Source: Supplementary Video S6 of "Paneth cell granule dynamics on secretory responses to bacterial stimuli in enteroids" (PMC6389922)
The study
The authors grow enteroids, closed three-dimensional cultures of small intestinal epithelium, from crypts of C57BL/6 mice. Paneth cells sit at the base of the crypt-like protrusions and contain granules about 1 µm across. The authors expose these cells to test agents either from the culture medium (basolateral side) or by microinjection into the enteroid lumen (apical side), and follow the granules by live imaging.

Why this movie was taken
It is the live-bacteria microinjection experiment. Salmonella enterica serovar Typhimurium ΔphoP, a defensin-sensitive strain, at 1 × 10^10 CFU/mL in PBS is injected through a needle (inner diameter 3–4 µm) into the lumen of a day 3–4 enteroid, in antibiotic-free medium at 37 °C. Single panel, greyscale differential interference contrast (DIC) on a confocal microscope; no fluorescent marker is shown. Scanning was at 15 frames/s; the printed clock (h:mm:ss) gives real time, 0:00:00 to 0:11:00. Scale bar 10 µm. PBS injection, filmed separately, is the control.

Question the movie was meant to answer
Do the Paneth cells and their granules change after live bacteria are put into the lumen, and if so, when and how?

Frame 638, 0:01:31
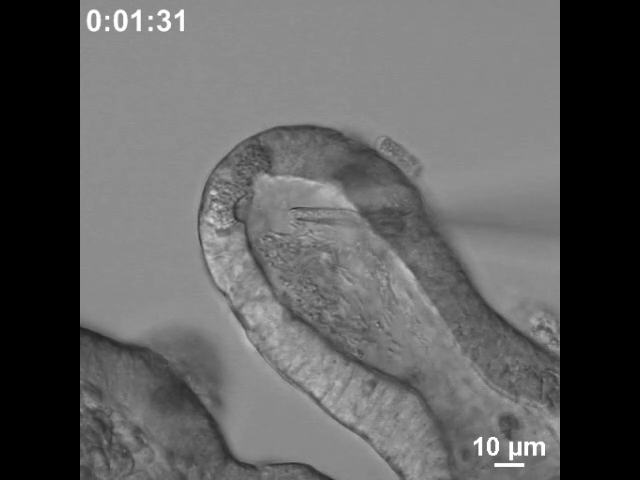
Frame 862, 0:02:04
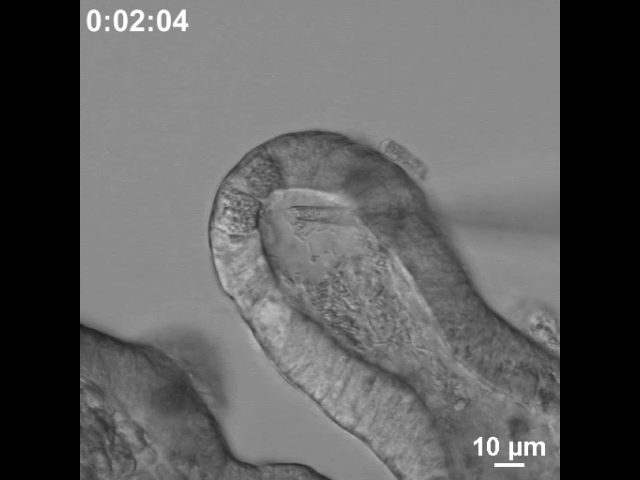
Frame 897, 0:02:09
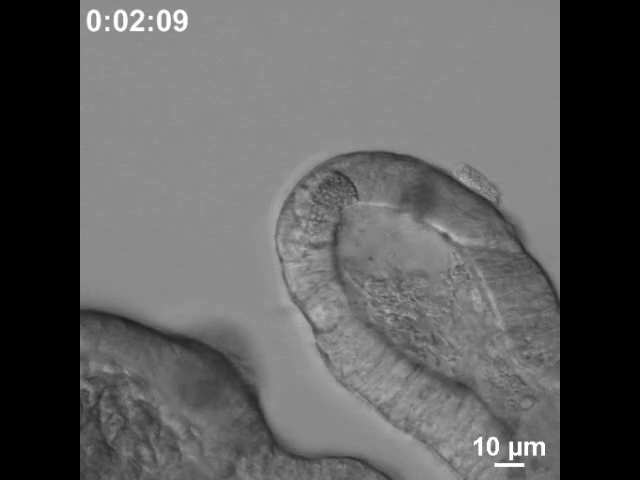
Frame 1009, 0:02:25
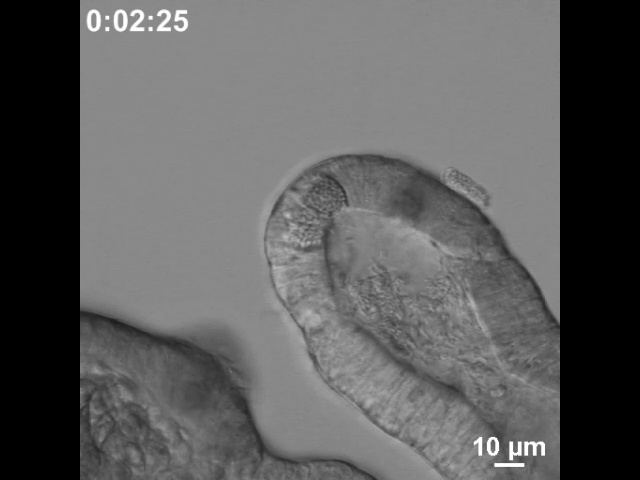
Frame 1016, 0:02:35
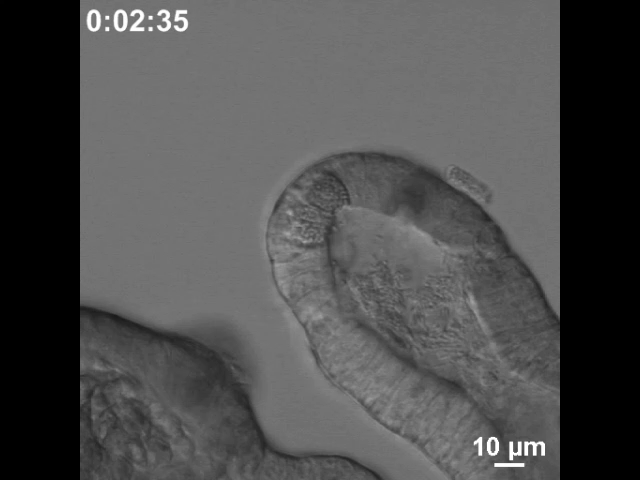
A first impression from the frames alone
A bacteria-poor zone persists in front of the Paneth cells after injected flow stops. The cloud keeps a fairly sharp front about 20 µm from the crypt base, with only scattered rods ahead of it, including well after needle withdrawal. Motile Salmonella would be expected to cross that gap in seconds. Explanations include mucus or resident Paneth secretion excluding bacteria, poor motility after preparation in PBS, or a purely hydrodynamic cause: the earlier, mostly clear pulse may have filled the dead end with fluid that the second pulse could not displace. If it is a gel, unstimulated crypts already have a physical barrier that delays contact and could explain a late Paneth response.

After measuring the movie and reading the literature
Injected Salmonella freeze short of Paneth cells
In one filmed mini-gut, injected bacteria stopped moving once the needle left: the main cloud halted about 20 µm short of the defensive Paneth cells and came closer only as the cavity shrank, as if held in something thicker than water.

What cannot be tested comes first: mucus is unstained, there are no beads, the inoculum was not filmed, and this is one enteroid. The cause of what follows is therefore inferred.

The reader's observation holds. A zone nearly free of bacteria lies between the Salmonella cloud and the blind end with the Paneth cells, and it survives withdrawal of the needle. The front is 22.8 µm from the base wall at 2:10, 16.6 µm at 3:05 and 12.1 µm at 3:55, and the gap is present in both focal planes used. It halves as the lumen deflates.

It begins with flow. The first pulse inflates the lumen with mostly clear fluid. Bacteria then leave the tip on the side away from the base, and the front forms just beneath the tip. The band widens while the needle stays in.

It lasts because the bacteria hardly move. Over 5-6 s after withdrawal, 20 of 20 tiles of the cloud kept their texture in each of four frame pairs, as tissue did. With the needle in, only 4, 9 and 6 of 20 did. Inside the gap three lone objects could be followed. One rod kept place and angle for about 55 s, drifting 2 µm with the tissue; its jitter of 0.062 µm is below that of every synthetic rod diffusing at 0.03 µm²/s or more. The other two are weaker: one seemed to turn by 20-30° and was later lost, the other moved about 1 µm between focal visits. A dot in a bulge of the wall also shifted about 2 µm, at a focus change. Over 30-50 s the cloud loses its pattern somewhat more than tissue does, so slow rearrangement remains possible.

A barrier peculiar to the Paneth front is thus unnecessary. Lost motility is plausible after centrifugation and ice-cold PBS, but would not stop Brownian motion. Thick, mucus-like contents are the likeliest reason, at about even odds; clumping or attachment out of the plane is the main alternative.

The text, figures and supplement examined do not describe this; the paper assumes a diluted mean dose. The nearest study opened found Salmonella swimming almost freely in human and mouse enteroids, which argues against a general gel. Gastric organoid lumens do hold viscoelastic mucus. What is new is small: one enteroid in which injected bacteria were held still, so that dose and contact time may depend on needle placement and deflation.

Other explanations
1. Selective barrier or Paneth secretion at the front. For: sharp front. Against: lone rods inside the zone; whole cloud equally still; gap set at injection and passively shrinking; dye reaches the base in another enteroid, although a gel could pass dye. About 10%.
2. Only lost motility (centrifugation, ice-cold PBS) in watery fluid. Against: Brownian motion also missing in rod H. Alone about 15%; as contributor possible. The inoculum was not filmed.
3. Bacteria clumped, or tracked rods stuck to wall or strands out of plane. For: dense cloud, few lone rods. Against: rod H looks free in the plane. About 25%; this can hold together with the flow origin.
4. Bacteria filling the zone out of plane. Against: gap in 2 of 2 planes. About 5%.
5. Compression freezing faint texture. Against: medium noise decorrelates, about 0.1, and cloud change is seen with the needle in. About 3%.
Rivals are not all exclusive.

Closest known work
Nearest: PMC7844539 (opened). S. Typhimurium microinjected into human and mouse enteroids. Same: luminal injection, live single bacteria. Differs: wild type swam 'relatively unconstrained' and reached the epithelium within seconds; non-motile ΔmotA was inferred to sediment to the bottom. This counts against a general gel in enteroids. Left as new: in one mouse enteroid, a ΔphoP cloud and at least one lone rod held still short of the Paneth cells.
PMC13598651 (opened): bead microrheology of human gastric organoid lumens. Same: viscoelastic luminal mucus. Differs: stomach, inert beads.
PMC10673263 (abstract only): H. pylori unable to swim in acid-gelled mucin.
PMC12732732 (abstract only): ΔphoP Salmonella swims less after acid adaptation; would not remove Brownian motion.

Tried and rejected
First synthetic control failed, giving D = 0.26 for a motionless rod near a wall; replaced by a check. Automatic needle-phase front is triggered by scattered rods; kymograph used. The large clear-zone box included wall, and the empty-gap box keeps fixed background texture (0.55 at 9.5 s), so correlation alone cannot prove a still rod. Diagonal axis profile unreliable after about frame 1393. Automatic orientation jumped to neighbours for rod B in 913, 919 and 1003 onward and failed for rod X. Long-interval cloud correlation fell to 0.2-0.5 after 30-50 s, as deflation deforms it, while tissue kept 0.4-0.66, so slow rearrangement is not excluded. Bacterial density not measured.

